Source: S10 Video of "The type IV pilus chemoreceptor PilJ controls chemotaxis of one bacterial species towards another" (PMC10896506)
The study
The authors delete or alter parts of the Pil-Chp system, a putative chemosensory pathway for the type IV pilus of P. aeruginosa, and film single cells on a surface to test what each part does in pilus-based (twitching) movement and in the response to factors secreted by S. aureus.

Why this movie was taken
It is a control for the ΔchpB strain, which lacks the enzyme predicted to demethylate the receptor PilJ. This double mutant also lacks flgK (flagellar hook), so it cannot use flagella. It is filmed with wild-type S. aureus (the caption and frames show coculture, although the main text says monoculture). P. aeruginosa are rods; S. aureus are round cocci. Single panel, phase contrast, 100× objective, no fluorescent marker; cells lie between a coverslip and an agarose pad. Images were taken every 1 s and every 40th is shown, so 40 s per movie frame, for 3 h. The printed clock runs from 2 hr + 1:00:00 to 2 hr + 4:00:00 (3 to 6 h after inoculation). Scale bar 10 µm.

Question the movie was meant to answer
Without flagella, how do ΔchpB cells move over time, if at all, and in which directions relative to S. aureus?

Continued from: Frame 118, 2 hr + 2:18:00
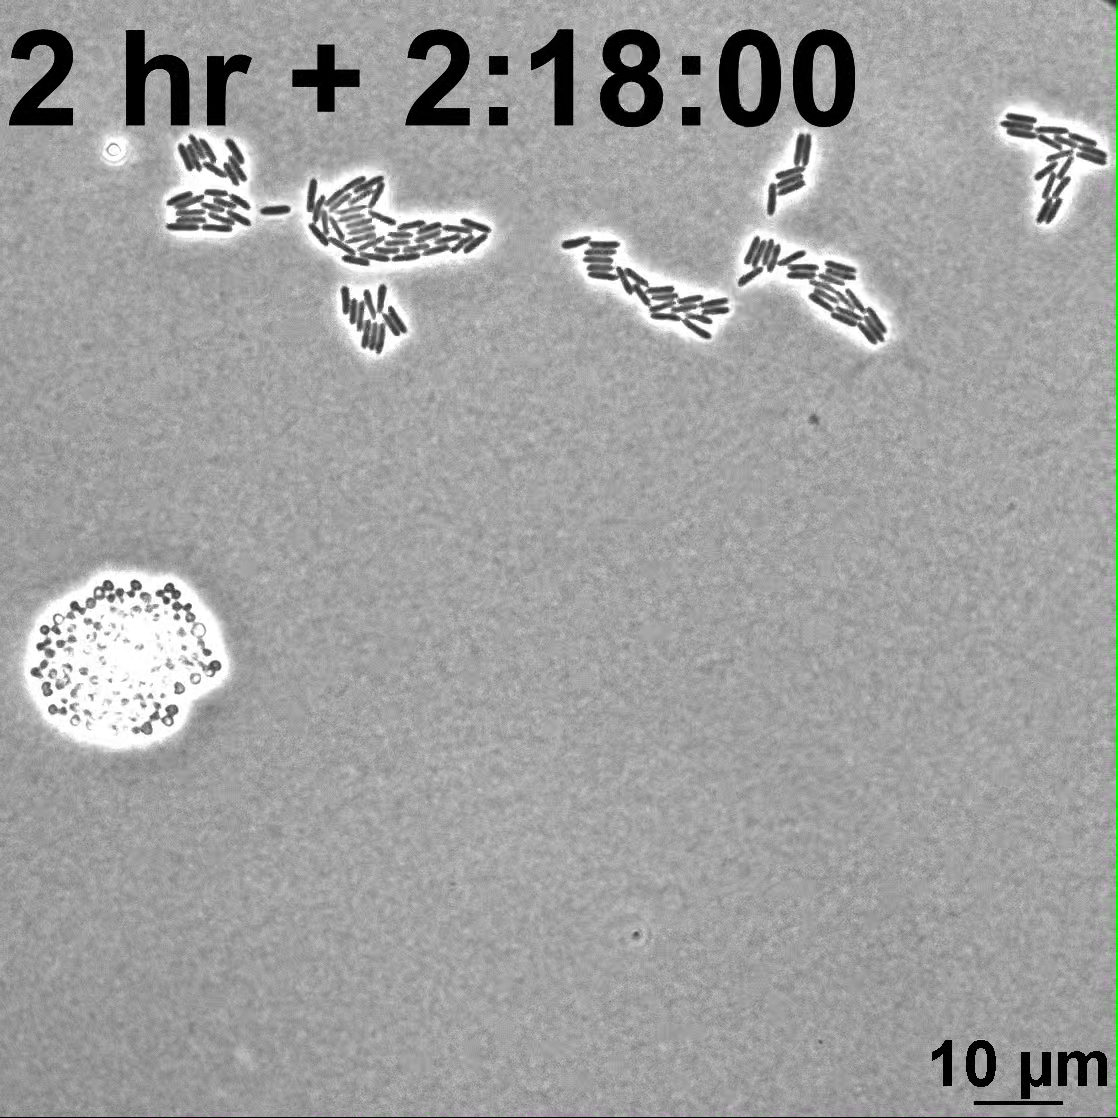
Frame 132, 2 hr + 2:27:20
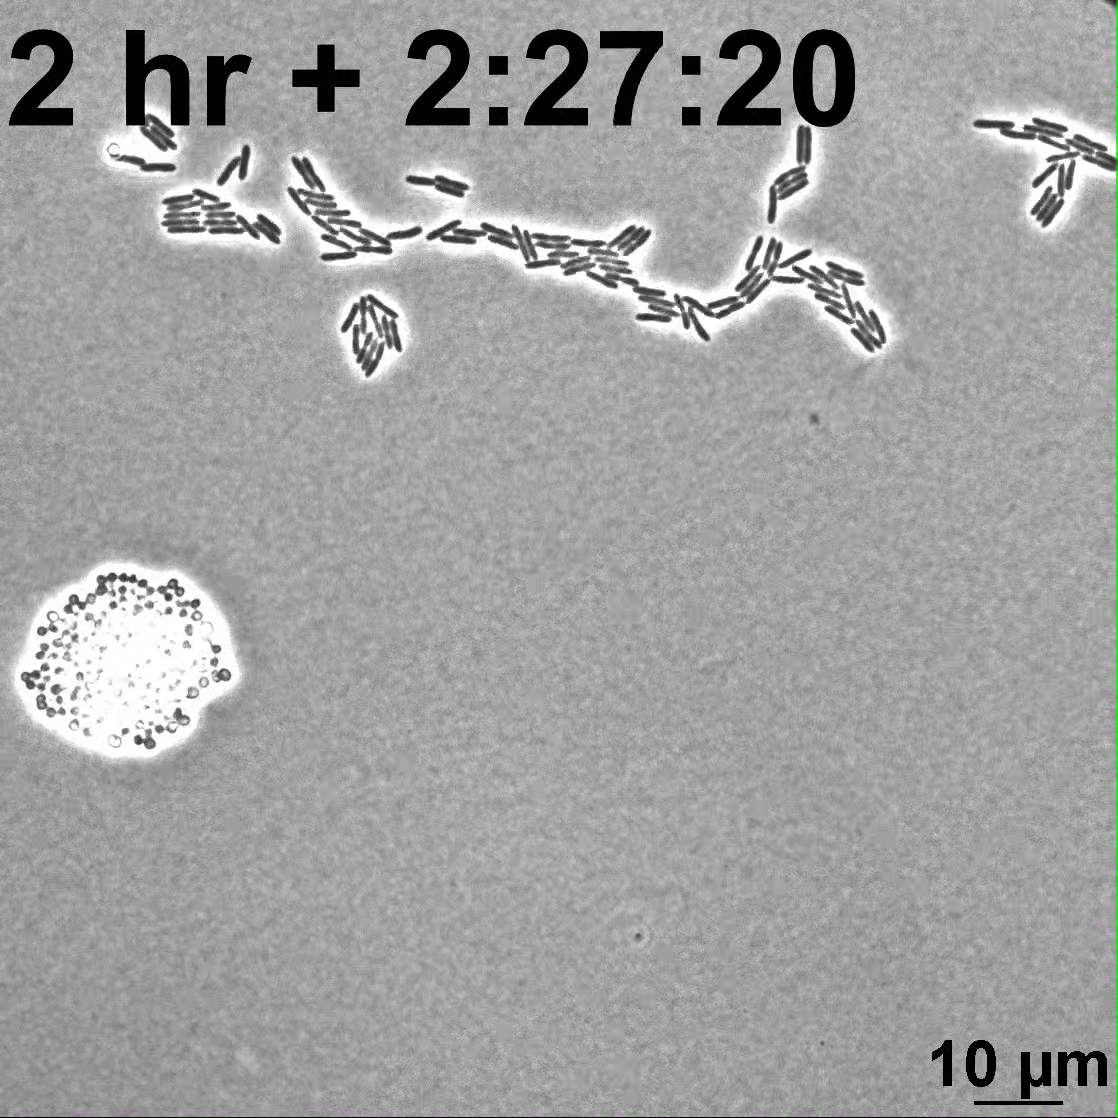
The flagellum-less ΔchpB rods go through another round of merging and splitting, and the excursion toward S. aureus stalls. The packet shed from the middle raft quickly re-sorts into a teardrop but gains only about 2 µm on the cocci in 9 min. That weakens it further as evidence of steering.

Its parent raft opens within 80 s. By 2:21:20 a file of rods streams out of it on the side away from S. aureus, leaving three stragglers, and rods seen at the field's edge by 2:22:40 probably come from this file. The remaining rods bridge to the rear group's curved file at 2:22:40, part again by 2:24:00, and form a nearly continuous chain to the far arm by 2:27:20. Gaps that open and close this fast fit pili pulling on neighbours or the surface, with growth mainly adding cells.

Some front rods also move outward, away from the cocci, while their ladder-like neighbours stay put. Movement is thus active but shows no shared direction. The S. aureus cluster widens by about 2 µm, uninvaded.

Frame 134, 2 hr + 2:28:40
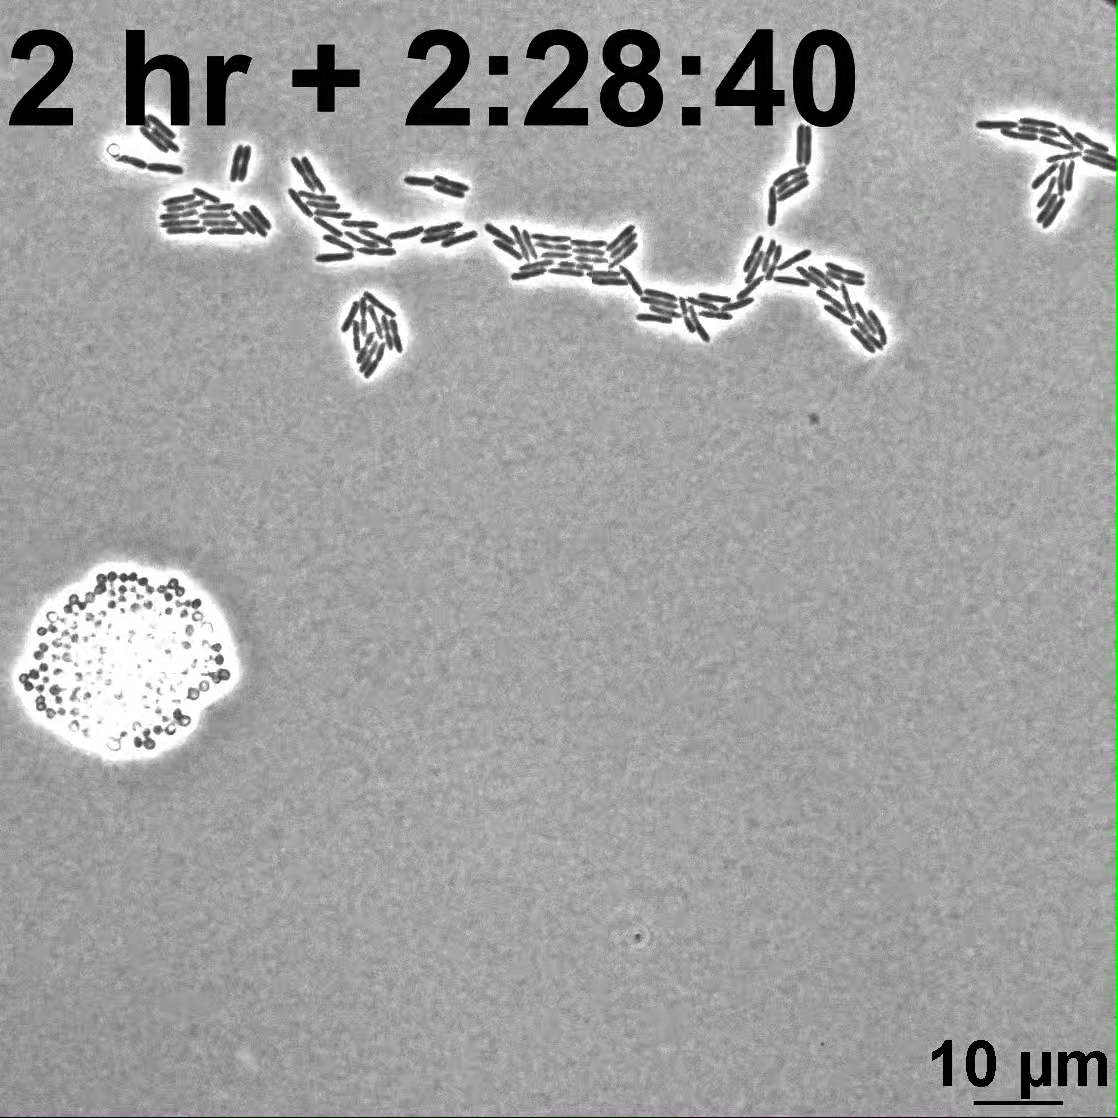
The chain of flagellum-less ΔchpB rods comes apart again within 80 s of forming, as its middle section packs into a block. In the first 40 s, rods in that section line up more side by side. In the next 40 s, the linking file parts, leaving a gap of about 1.5 µm: three or four rods stay with the raft nearer S. aureus, while those across the gap turn obliquely against the end of the block.

Pilus retraction between neighbours could draw rods together and break the weakest link. Side-by-side adhesion or capillary forces in the thin liquid layer could also favour alignment, but growth alone would not open a gap. Two rods beside the front packet likewise close from a V into a parallel pair, and the packet's trailing rods tuck in alongside one another.

These are local rearrangements with no net travel. The teardrop packet nearest S. aureus stays put, so its approach remains stalled, and the cocci are essentially unchanged.

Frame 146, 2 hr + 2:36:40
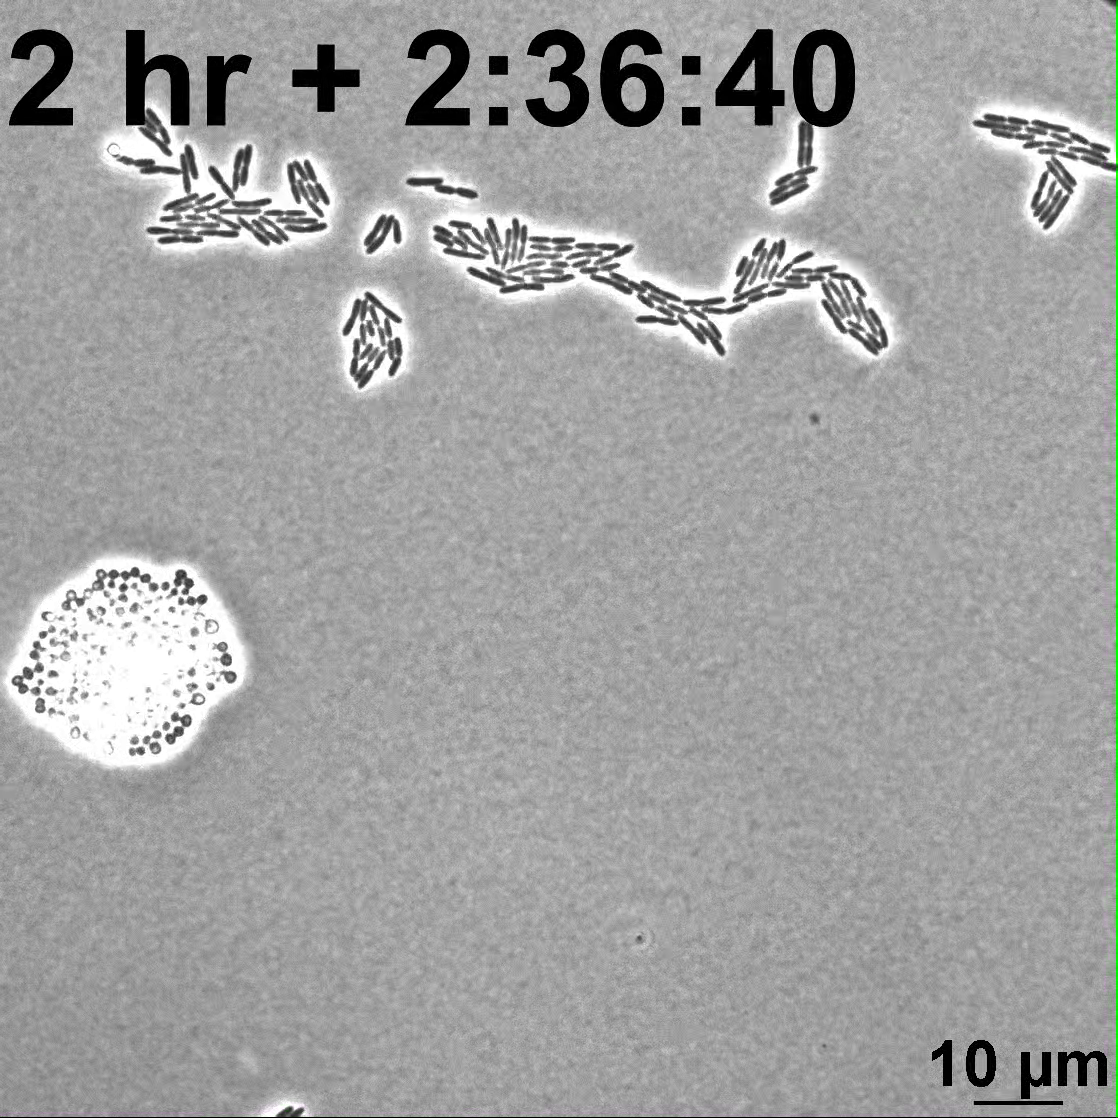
The flagellum-less ΔchpB rods divide up one of their own rafts: the middle raft is shared out between its two neighbours within about 7 min. A link forms first. By 2:31:20 its trailing rods reconnect with the block behind, just as the block briefly parts from the rear chain. The link then breaks. Most of the raft shifts several micrometres forward and merges with the front packet, while the rods of the link draw back into the block, rebuilding its near end. Two or three rods are stranded in a gap of about 12 µm.

Opposite movements from a shared link fit a tug-of-war between pili pulling on neighbours or the surface; growth should push cells apart but not gather them into separate groups.

These moves run mainly along the colony's axis, bringing the raft's rods barely closer to S. aureus. The teardrop packet stays stalled, and the cocci expand slightly, uninvaded. A few rods also appear at the field's opposite edge, beyond the cocci, from outside the view; their direction cannot yet be judged.

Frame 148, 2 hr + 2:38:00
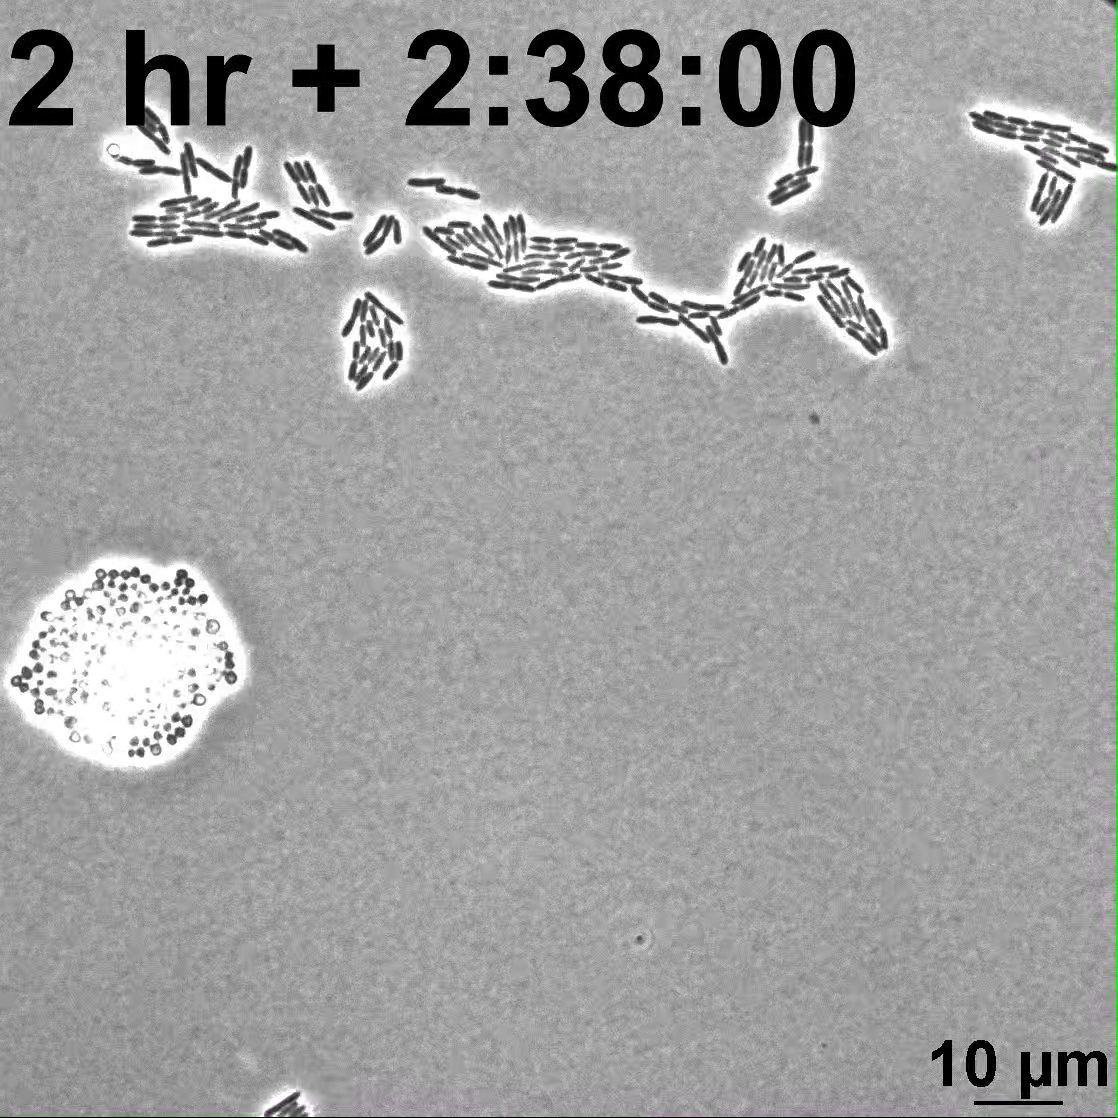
The flagellum-less ΔchpB rods promptly undo part of the merger: the enlarged front packet splits, again with movements in opposite directions. In the first 40 s it only creeps forward; in the next 40 s its main body has advanced about 2 µm in all, while two trailing rods slip out the other way beneath the ladder-like row. Those two narrow the gap to the stranded rods from roughly 4.5 to 1.5 µm. Pili at opposite poles pulling neighbouring cells apart would fit, and growth could add only a little push.

The block across the gap rearranges sooner. Within 40 s its near-end rods fan out about 1 µm toward the front, and the link to the rear chain thins to nearly single file, probably as link rods slide into the block.

These shifts run mostly along the colony's axis, not toward S. aureus. The teardrop packet and cocci hold still. Rods beyond the cocci edge about 1.5 µm farther into view, too little to judge attraction.

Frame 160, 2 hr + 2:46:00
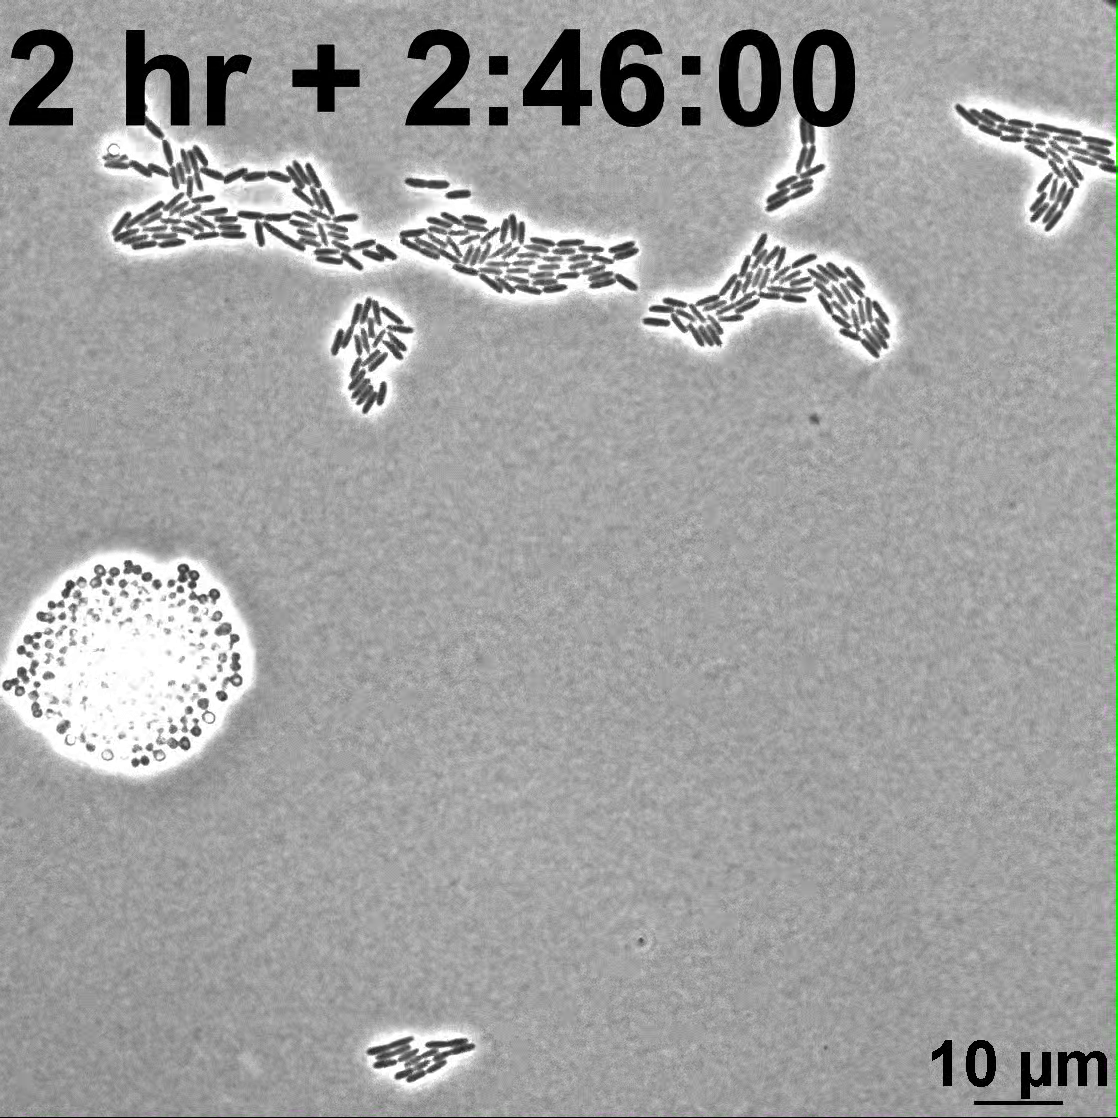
The flagellum-less ΔchpB rods cross open surface again, without any net approach to S. aureus. A packet of about a dozen rods enters from beyond the cocci and covers about 9 µm between 2:39:20 and 2:42:00, then nearly stops. It passes sideways, its nearest rods staying about 39 µm from the cocci throughout. Its path before entering is unknown, so this is one case of unbiased travel rather than a test of attraction. A compact group crossing open surface and stalling fits coordinated type IV pilus pulling; growth could not carry it.

In the main colony, the stranded rods act as go-betweens. The block's near-end rods reach them by 2:39:20, several separate with them by 2:40:40, and a thin bridge then forms before these rods join the front packet, leaving a narrow gap to the block. The block also parts from the rear chain, whose single file draws into a thicker raft, probably through pili or adhesion between neighbours.

The teardrop packet stretches about 2 µm toward S. aureus around 2:43:20 while its rear stays put, a small advance. The cocci expand slightly, uninvaded.

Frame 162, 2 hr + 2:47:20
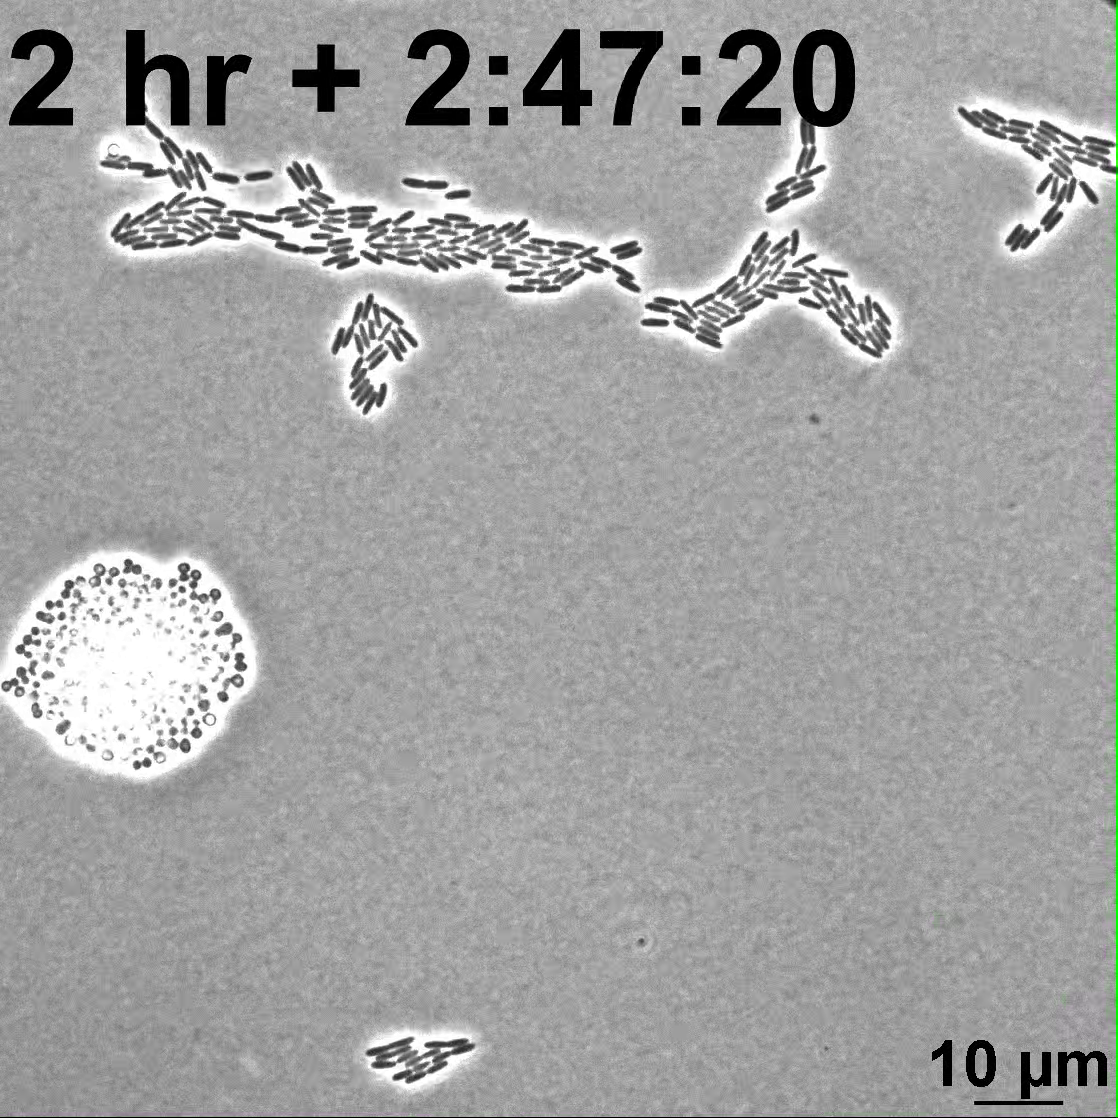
The flagellum-less ΔchpB front packet and block rejoin, closing the narrow gap left in the last interval. Within 40 s, several rods at the junction turn crosswise and touch the block; 40 s later they lie along the colony's axis in a continuous raft nearly 60 µm long. The block's near-end rods have pushed about 4 µm toward the front packet, whose narrow middle opens into two thin strands. Pilus retraction between neighbours could draw the groups together while stretching that middle, with side-by-side adhesion or capillary forces then aligning the rods; growth is a poor explanation for such a quick switch.

Elsewhere contacts break. The single-file bridge between the ladder-like rows beside the front packet parts, and a compact side arm of the most distant group frays in the last 40 s, sending a few rods about 4 µm outward. These rods move slightly nearer S. aureus, but from roughly 100 µm away, so this is weak evidence of steering.

The teardrop packet, the packet beyond the cocci and the S. aureus cluster hold position.

